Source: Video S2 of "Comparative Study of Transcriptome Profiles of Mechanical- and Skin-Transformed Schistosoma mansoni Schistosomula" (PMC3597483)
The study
Cercariae, the free-living larvae of the parasite, lose their tail and become schistosomula when they enter host skin. The authors make schistosomula in two ways, by mechanical shear (vortex and syringe needle) or by letting cercariae cross isolated mouse skin, and compare the two preparations, mainly by RNA sequencing at 24 h.

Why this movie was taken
It documents the living skin-transformed preparation; a companion video shows the mechanically transformed one. Cercariae (NMRI strain) were placed above mouse skin for 3 h, with medium at 37°C below; the parasites were then washed and cultured at 37°C in DMEM with 10% serum. Single-panel transmitted-light view on an inverted microscope (10× or 40× objective; which one is not stated), recorded with a Dino-Lite camera. No stain or fluorescent marker; colours carry no label information. Parasite age at filming, frame interval and scale are not given, and no clock or scale bar is visible in the first and last frames.

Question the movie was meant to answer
What do skin-transformed schistosomula look like under the light microscope, and how, if at all, do they move and change shape?

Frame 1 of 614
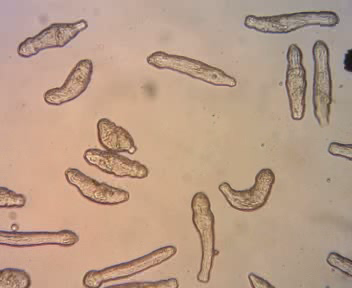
These are schistosomula of *Schistosoma mansoni*, the larval stage that starts when a cercaria sheds its tail and enters host skin. Each is a small flatworm body with a muscular oral sucker and head organ in front, a ventral sucker further back, and gland cells whose secretions help it through skin. Beneath its syncytial tegument, circular muscle squeezes the body long and thin, longitudinal muscle shortens it, and one-sided contraction bends it. Because the tissue and fluid inside keep nearly constant volume, narrowing in one region forces lengthening elsewhere. In host tissue, such cycles, combined with gripping by the suckers, push the larva forward. The movie asks whether larvae that crossed isolated skin have this form and use it.

Nearly all the bodies lack the long forked tail, consistent with transformation; one has a ragged, split hind end that could be tissue damage, a tail remnant or blur from movement. The larvae are caught in very different postures: rod-like with a bulbous end, probably the head; short and plump with wrinkled flanks; or curved into a U. That spread suggests that individuals are at different, unsynchronised phases of muscle contraction, although one frame cannot separate this from fixed differences in shape. Their outlines are smooth or folded and mostly intact, so they look viable.

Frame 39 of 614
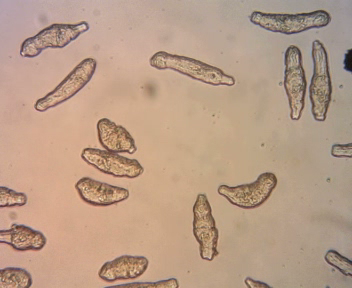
The larvae are alternating between longitudinal and circular muscle contraction, each on its own schedule, so the varied postures are largely phases of a movement cycle rather than fixed shapes; in cultured schistosomula, repeated shortening and elongation is the dominant movement (PMC3894222). In the rod-like larva below the U-shaped one, thickening spreads from the bulbous end, drawing the thin end in until the whole body is plump; the larva near the bottom follows the same sequence and the long one at the left edge nearly completes it. This suggests a wave of longitudinal contraction travelling along the body, displacing tissue into a wider, more folded form. The lower of the two upper-left larvae does the reverse, straightening its bend and then stretching about 1.3-fold, as circular muscle would make it do.

The larva that seemed ragged shortens abruptly to an intact, rounded hind end, then slowly narrows and extends its opposite end; the split end was therefore probably motion blur or an image artefact, not damage or a tail remnant. Several others barely change. Most movement happens on the spot, perhaps because the suckers find little purchase here.

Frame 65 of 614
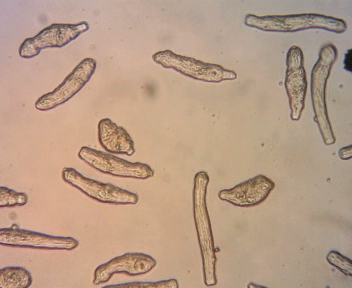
Several larvae now enter the elongation half of the cycle, with circular muscle probably squeezing the body while longitudinal muscle relaxes. The wrinkled larva below centre stretches about 1.7-fold into a smooth rod as its folds flatten out, so the surface folds seem to be slack tegument taken up during lengthening. Both its ends move outward, as expected if neither sucker is anchored; the stretch therefore yields little travel. The plump larva at the left edge also becomes a rod, its head pushing well forward.

One of the two side-by-side larvae becomes a rod too, then bends and swells at one end while the rest stays thin. That fits the earlier idea that shortening starts at the bulbous end and spreads. The lowest of the stacked three bends first, then straightens and lengthens; the middle one smooths its wrinkles and extends its free end. The U-shaped larva instead shortens and thickens as its thin arm draws in. These opposite phases argue against a shared trigger; the nearly simultaneous jumps late in the interval may reflect a recording stall. The uppermost stacked larva and a few others remain almost still, so activity is intermittent.

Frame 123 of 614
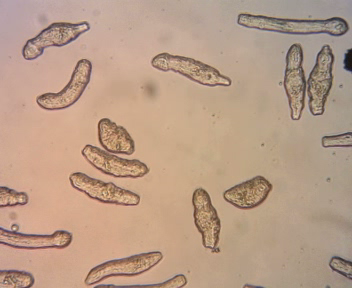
Longitudinal contraction now sweeps from the bulbous, probable head end to the hind end in two larvae, strengthening the earlier reading of a travelling wave. The rod below centre first swells at its head and bends behind it, then its forebody thickens while the hind part is still thin. Finally the hind end is drawn in, leaving a wrinkled body about 0.6 of its former length. The right-hand larva of the side-by-side pair completes the same sequence sooner, then lengthens more gradually; in this larva shortening is the quicker phase, although the one below centre shortens no faster than it stretched. In both, the hind end moves further than the head. A speck left in place as the first body slides past confirms this, hinting that the swollen front resists backward slip through drag or weak sucker grip.

Two other long larvae form head-like bulbs, perhaps the start of the same wave. The lower of the two upper-left larvae curves by one-sided contraction and the bottom larva stretches, although several such changes come together late, so their speed is uncertain. Others hardly move.

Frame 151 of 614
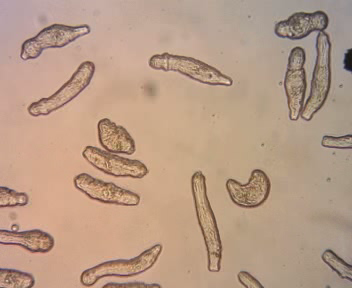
The longitudinal contraction wave now runs to completion in the long larva beside the paired ones. A second swelling forms just behind its head bulb and grows as tissue is displaced into it, the hind part stays a thin stalk, and that stalk is then drawn in, leaving a plump body about half as long. The larva with its head bulb near the left edge has begun the same sequence. Both heads retreat, although in the first larva the hind end moves further, which weakens my suggestion that the swollen front resists slip; any grip is partial.

The larva below centre shows the reverse phase: its head end tapers first, then the whole body becomes a smooth rod about 1.5 times longer, suggesting that circular contraction starts anteriorly too. Its hind end pushes back about as far as its head advances, so unanchored stretching yields little progress. One of the pair also lengthens, while a plump neighbour folds into a U by one-sided contraction. Some of these jumps coincide, perhaps through recording stalls. The upper two stacked larvae stay nearly still.

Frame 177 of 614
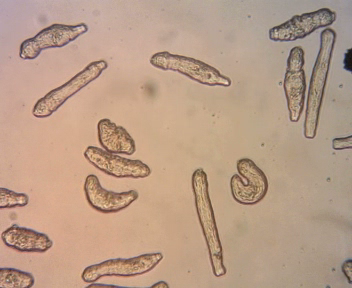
The larva at the left edge completes the longitudinal contraction wave it had begun, a further case of the head-to-hind sequence. Its head and forebody swell into a rounded mass while the hind stalk stays thin, and then the stalk is drawn in, leaving a plump, wrinkled body. Its head retreats only slightly and then recovers, so some grip or drag at the front probably lets the hind end do most of the moving.

The rod at upper left takes a small step: one end extends while the other stays put, then the trailing end follows. Such alternation suggests brief anchoring, by suckers or friction, but its head is hard to identify, so this could be backward travel.

The right-hand paired larva thins and lengthens, mostly by moving its lower end. One-sided contraction curls the lowest stacked larva into a crescent and tightens the U-shaped one, whose upper arm then extends. Some late jumps coincide, so their speeds remain uncertain.

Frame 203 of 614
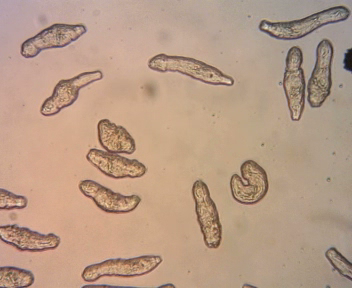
Longitudinal contraction shortens three rods while circular contraction lengthens their neighbours, so each larva probably runs its own muscle rhythm. The larva below centre swells behind its head before its hind stalk is drawn in, ending at about 0.65 of its former length. Its hind end moves nearly three times as far as its head, again suggesting only partial grip or drag in front. The right-hand paired larva shortens similarly, leaving its hindbody widest, as if the displaced tissue had collected there.

The upper-left rod is caught mid-wave, its midbody swollen and its other end still a thin stalk. By the sequence in other larvae, its bulbous lower end is probably the head, which was unclear before.

The wrinkled larva above the pair tapers at one end, then becomes a smooth, curved rod about 1.4 times longer, extending both ways. The crescent-shaped larva straightens, relaxing its one-sided contraction, and develops a constriction behind its head. Some late changes coincide, so their speed is uncertain.

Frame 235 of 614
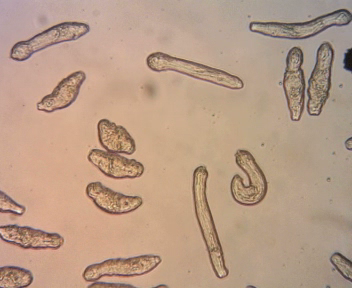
Circular contraction now runs from front to back in the larva below centre, supporting the idea that lengthening, like shortening, starts at the head. Its forebody becomes a thin tube while the hindbody is still broad, and then the whole animal evens out into a rod about 1.6 times longer. The hind end moves back about twice as far as the head advances, so this unanchored stretch again gives little progress. The dark line across its hind part is a small particle that keeps its place in the dish as the narrow tip slides past it, so the backward slip is real.

Two quiet larvae join in, each lengthening about 1.2-fold. The uppermost larva on the left tapers and advances only its head end, which then rounds into a bulb; the long central one extends both ways, then pulls its head back a little. The upper-left larva caught mid-wave draws in its stalk and becomes plump, and its probable head end narrows, possibly starting the next stretch. The right-hand paired larva instead tapers and extends at its hind end, so front-first lengthening is not universal. The U-shaped larva extends its upper arm late. The upper two stacked larvae remain nearly still. Several larvae jump together midway, so the speed of the main stretch is uncertain.

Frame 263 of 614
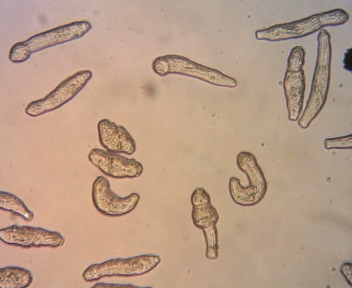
The larva below centre repeats its longitudinal contraction wave. Its head draws back first, the forebody then swells with displaced tissue, and last the hind stalk shortens, leaving an animal about 0.65 of its former length with a still-thin stalk. Head and hind end retreat about equally, unlike in its previous contraction, so the swollen front held no steady grip; I now think its anchoring varies from cycle to cycle.

The upper-left larva follows with the stretch it seemed to be starting: its probable head end tapers and extends first, and the body becomes a smooth rod about 1.3 times longer, again front-first. The long larva near the centre gives back its recent stretch, thickening and bending behind its bulbous head and shortening to about 0.87, without drawing in its hind part as a full wave would.

Late on, the right-hand paired larva lengthens about 1.4-fold at both ends and the lowest stacked larva curls by one-sided contraction. These coincide, so their speeds are uncertain. The upper two stacked larvae stay nearly still.

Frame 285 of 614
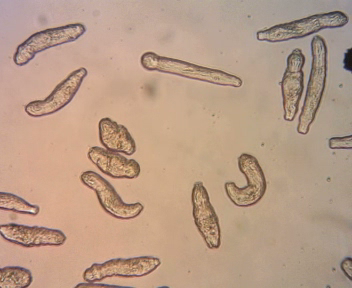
The larva below centre makes a small net advance. Longitudinal contraction quickly draws in its hind stalk while the head stays put, and tissue then fills the hindbody. Next the forebody narrows and the head extends, probably by circular contraction, while the hind end barely moves. Alternating hold at front and then rear is what crawling needs, so this cycle shows brief anchoring, by suckers or friction, that earlier cycles lacked.

The long larva near the centre stretches again, about 1.2-fold, its head end tapering and advancing more than the hind end retreats before the head bulb rounds up again. Its length can therefore rise and fall without a full contraction wave. The upper-left larva with a head bulb begins to shorten, its neck thickening until the bulb merges with the forebody.

The lowest stacked larva relaxes its crescent: its upper end thins, extends and bends the opposite way, giving an S, so different body regions can contract on opposite sides. The middle stacked larva only deepens a constriction near one end, a sign of weak local contraction.

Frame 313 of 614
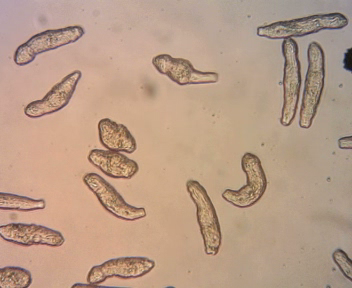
The long larva near the centre finally runs its longitudinal contraction wave, directly after the stretch that preceded it. It stays extended at first; then its neck thickens and blurs the head bulb, the forebody swells with displaced tissue, and the still-thin hind stalk is drawn forward, leaving it at about 0.65 of its former length. The hind end moves about twice as far as the head, again suggesting partial hold or drag in front.

The left-hand paired larva does the reverse. Its waist smooths out as its head tapers and advances to touch the larva above, lengthening the body about 1.2-fold; the head then rounds up. Contact might trigger that rounding, but the central larva's head also rounded after stretching, without contact. Its partner bends its front end briefly and shortens modestly.

The larva below centre elongates abruptly, bending its forebody and pushing its hind end back, so its rear hold was brief. The middle stacked larva's constriction relaxes, showing reversible local contraction.

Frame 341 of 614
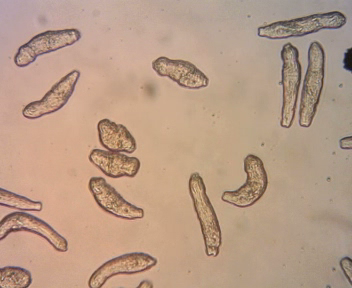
Circular contraction, probably with one-sided bending, turns two plump larvae into smooth curved rods. In the one at the lower left, the wrinkles vanish and the visible end tapers, then rounds into a knob; this larva touches nothing there, so rounding after a stretch evidently needs no contact. The ring at its bend is not one of its organs but a round particle that has lain at this spot in the dish since the start. The bottom larva uncurls and extends similarly. Both change mainly in one step, so a recording stall may exaggerate the speed.

The central larva completes its longitudinal wave: the hind stalk is drawn in quickly while the head barely moves, then the body lengthens slightly, so the front held this time. The larva below centre narrows its forebody and advances its head while the hind end stays nearly fixed, again suggesting brief rear anchoring.

The left-hand paired larva withdraws its head from its neighbour and forms a neck. The lowest stacked larva shortens and blunts its upper end. The middle one's constriction returns without spreading, so its contraction stays local.

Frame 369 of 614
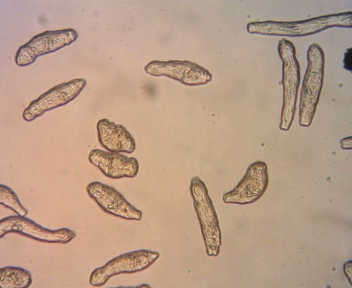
The lower-left curved larva now appears to probe with its head, combining one-sided contraction with protrusion of its tip. As its bend relaxes, the head swings up from pointing downward; the rounded knob then narrows behind and a pointed cone emerges. This is probably the head organ pushed forward: in cercariae the gland ducts open at its tip (PMC9062357), although no secretion is visible.

Its upper neighbour draws in a thin stalk while tissue swells behind it, probably longitudinal contraction retracting a blunt hind end. One-sided contraction then bends this end down until it rests near or against the probing larva.

The upper-right larva holds its length, then stretches late into a slender rod that reaches out of view. The central larva lengthens modestly, mainly by head extension, whereas the U-shaped larva shortens and thickens into a crescent. The upper two stacked larvae scarcely move.

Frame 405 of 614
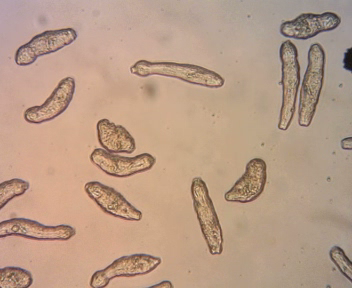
The middle stacked larva, almost still since its early stretch, now rejoins the cycle, so its long quiet was a pause rather than lost capacity. Its constriction smooths out, then the end away from its neighbours tapers, extends and curves upward while the other end stays nearly fixed, probably circular contraction combined with one-sided bending.

The upper-right larva repeats the longitudinal wave: tissue swells behind its rounded head, leaving a thin hind stalk that is drawn in last. It shortens to about 0.6, its hind end moving more than twice as far as its head while both are in view, as expected with partial hold or drag in front. The larva at upper centre lengthens about 1.4-fold, its head extending first and rounding into a knob while the hind end continues backward.

At the lower left, the curved larva straightens and its pointed tip becomes blunt, so the protrusion is reversible. Its neighbour's narrow end swings away, then broadens into a small, head-like cap, so which end this is remains uncertain.

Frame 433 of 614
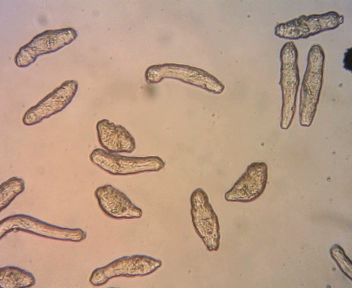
Longitudinal contraction now shortens three larvae mainly by pulling in the front. The larva at upper centre withdraws its pointed snout into a rounded head and bends it downward while the hind tip mostly holds. The larva below centre shortens to about 0.8 of its length, its head retreating about three times as far as its hind end advances. The lowest stacked larva gathers tissue in its upper, probably head, half while its thin lower tip stays put. Stronger rear hold therefore seems as possible as the front hold I stressed earlier, and shortening like this could carry a larva backward.

The lower-left curved larva probes again: its tip first draws back, then tapers and extends as circular muscle probably squeezes the forebody, and finally rounds into a blunt cap. Its midbody bows across the fixed particle beside it, so one-sided contraction bends the whole body and not only the tip. The middle stacked larva briefly shortens, then extends and straightens its free end while the other stays fixed, so its activity continues.

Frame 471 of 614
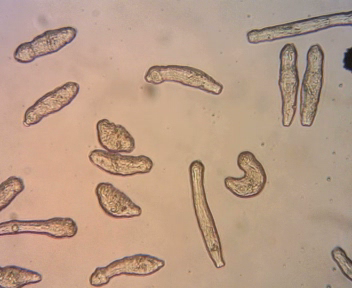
Circular contraction runs from head to hind end in the larva below centre. Its forebody narrows and bends first while the hind end holds still; the wide region then recedes, a narrow tip pushes out past the small particle lying across its hind part, and the animal becomes a smooth rod about 1.65 times longer. The head advances more than the hind end retreats, but the rear hold is again brief.

The lower-left larva straightens, then its head swells and the forebody thickens as the tip pulls back, probably the start of a longitudinal wave; its hind part, over the round particle, is still a thin stalk.

One-sided contraction folds the U-shaped larva, while its upper arm narrows and extends. The middle stacked larva shortens by drawing in only its free end. The wrinkled upper-right larva becomes a rod reaching out of view within a few frames, in two steps of the recorded image, so its true speed is uncertain.

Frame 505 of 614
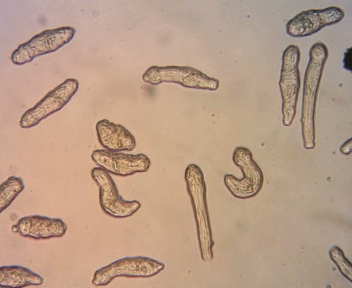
Longitudinal contraction completes the wave begun in the lower-left larva: the head and forebody swell first, then the hind stalk is drawn quickly into a plump, wrinkled body. The round particle it covered stays fixed in the dish while the body slides off it, ending outside the hind tip. The hind end has therefore truly been pulled forward, while the head retreats less. The larva below centre begins to shorten too, and the small particle at its hind part starts to shift with it, so the particle probably sticks loosely to its surface.

The upper-right rod shortens as well, a midbody swelling forming before its thin left end is pulled in. The right-hand paired larva does the opposite: its head tapers, stretches to its neighbour and then withdraws into a knob, while its hind end keeps extending. It ends about 1.3 times longer, having gained length mostly backward.

The lowest stacked larva bends, extends a slender upper end to the animal above, then turns it aside, as if probing. The uppermost stacked larva barely changes.

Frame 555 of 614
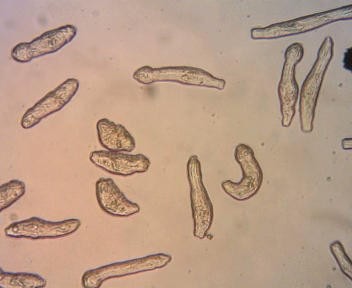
Two larvae complete a whole shorten-and-stretch cycle with net forward travel, the clearest crawling so far. In the right-hand paired larva, longitudinal contraction roughly halves the body, with the hind end moving further than the head. A pointed snout then emerges from the rounded head, the forebody tapers, and lengthening spreads backward, probably as circular muscle contracts. Its head ends slightly ahead of where it began and its hind end well ahead. The larva below centre does likewise, drawing in its hind stalk before stretching head-first, so changing hold or drag probably makes each stroke asymmetric.

As that hind end withdraws, it drags its loosely stuck particle a little way and then leaves it behind. The lower-left larva lengthens at both ends instead, its hind tip sliding back over the fixed round particle, so it gains little ground.

The upper-right and bottom larvae become rods, while the lowest stacked one withdraws its slender upper end into a plump crescent. The uppermost stacked larva stays nearly still.

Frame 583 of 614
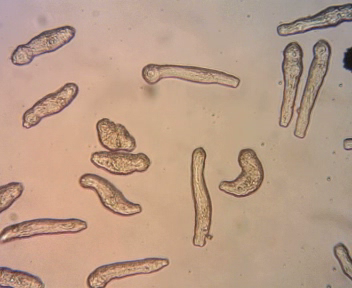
Circular contraction lengthens the lowest stacked larva from its probable head end. That end rounds, then extends and bends away from its neighbour; narrowing spreads backward until the plump crescent becomes an S-shaped body about 1.4 times longer. The opposite end hardly moves, the clearest rear hold so far, whether by sucker or friction.

Holding fails elsewhere. The right-hand paired larva stretches at both ends, then pulls its head back into a knob while its hind end stays behind, ending further back overall. The advance I called its clearest crawling is thus partly undone. The larva below centre also lengthens both ways, its hind tip sliding further past the stationary particle.

The left-hand paired larva keeps its length but fills its neck and forebody as its midbody thins, probably tissue displaced forward before longitudinal shortening. The upper-right larva shortens late, wrinkling as its visible end draws in. The upper two stacked larvae scarcely move.

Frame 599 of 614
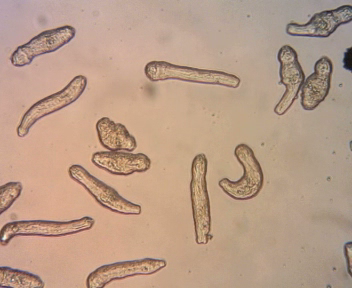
Longitudinal contraction shortens both paired larvae, confirming that the left-hand one's forward tissue shift was the start of its wave. Tissue swells behind its head while the thin hind stalk remains, and the body loses about a fifth of its length. The right-hand larva goes further: its midbody swells, its stalk is drawn in last, and it ends plump and wrinkled at about 0.55 of its former length. In both, the hind end moves further than the head, so any front hold is partial. Their swollen flanks meet and the hindbodies splay, perhaps by mutual pushing. Many larvae jump together early, so that speed is uncertain.

Circular contraction lengthens the lower of the two upper-left larvae about 1.3-fold, its upper end shifting first before the probable head tapers and extends, which leaves that polarity less certain. The lowest stacked larva straightens and extends while its opposite end stays put, so its rear hold persists. The central larva's neck thickens, possibly beginning another wave.

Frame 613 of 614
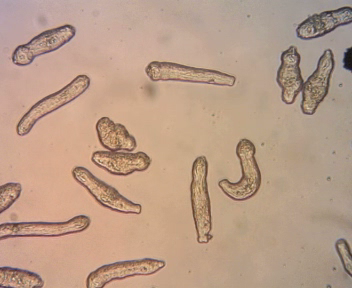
Longitudinal contraction completes the left-hand paired larva's wave: its hind stalk is steadily drawn in while its head hardly moves, so the front holds well this time, by sucker or friction. A pointed snout then emerges from the rounded head, probably the head organ being pushed out to start the next stretch. Its partner is already in that phase. Its head tapers into a cone and advances about twice as far as its hind end retreats, lengthening the body about 1.2-fold.

The U-shaped larva opens into a J as its upper arm extends and rounds into a knob, while its other tip stays fixed. The central larva's neck thickens and its hind end draws in slightly, supporting the start of a wave. The upper-right larva retracts its thin end into a plump body.

The upper two stacked larvae remain still. The movie thus ends with intact, tailless larvae cycling independently and intermittently. Most are near where they began, but the larva below centre and the lower of the two upper-left ones have each moved about a third of a body length or more toward their probable heads.

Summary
These schistosomula change shape by using muscle against a body of nearly constant volume. Longitudinal muscle probably makes them plump and wrinkled, circular muscle makes them slender and smooth, as proposed for schistosome larvae (PMC3894222), and one-sided contraction bends them. No clock is shown, so times are frame numbers. Rods and plump bodies interconvert from frame 39. Shortening often starts at the bulbous, probable head end and leaves a thin hind stalk that is drawn in last (frames 123–177, 313). Stretching often starts at the head too (235, 471), though not always. Shortening was not consistently quicker than stretching. Snouts protrude and retract (369–433, 613).

Neighbours cycle out of phase, and some pause: the middle stacked larva stretched around 65, rested, and became active again around 405, while the uppermost stayed almost still. Hold at either end varies, so most strokes gain little. Even so, the larva below centre ended about 0.4 body length ahead of its start, and the lower of the two upper-left larvae about a third. Two particles in the dish, one of which was later dragged a little, show that hind ends really slide.

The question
The movie answers clearly what this preparation looks like and how it changes shape, but only partly how well it moves. The larvae are intact, tailless bodies, plump, rod-like or curved (frames 1, 177, 613). The ragged end in frame 1 was temporary. Most lengthen, shorten and bend repeatedly and independently (177, 313, 471), mainly near one spot, with limited net travel in some.

Speeds and true sizes cannot be given without a frame interval or scale. The recorded image is often held for several frames and then jumps (for example before 259 and 405), so simultaneous sudden changes are recording steps, not shared triggers. The companion video of mechanically transformed larvae shows the same rod, plump and curved forms and similar lengthening and bending, although many of its plump larvae barely change. One field of unknown age from each preparation cannot show whether that difference is real. Suckers were never identified reliably; a small ring in the central larva's hindbody moves with the tissue until its contraction near 313 and could be the ventral sucker.

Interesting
1. Both shortening and stretching often begin at the head. This could mean anterior nervous control of a travelling wave, or regional differences in muscle or stiffness. I am fairly confident of the pattern but unsure of the cause. Knocking down a serotonin receptor left larvae rounded and unable to elongate fully (PMC3894222), so neural drive of circular muscle is plausible. Timed high-speed width maps, before and after blocking that signalling, would test it.

2. Two larvae advanced toward their probable heads between frames 1 and 613, in different directions, while free specks stayed put, so flow is unlikely. Variable hold at front and rear may ratchet the body forward. I am confident of the displacement, less so of the mechanism. Filming on surfaces of different adhesion, or in soft gel, with the suckers resolved would test it.

3. Activity differs greatly between neighbours: the uppermost stacked larva barely changed while others cycled repeatedly. It may be resting, damaged or at another stage of transformation; the middle stacked larva's long pause shows that quiet alone does not mean damage. The difference is clear, its meaning uncertain. Long tracking, then viability staining and single-larva RNA sequencing, could separate these and show whether mixed states affect pooled transcriptomes.

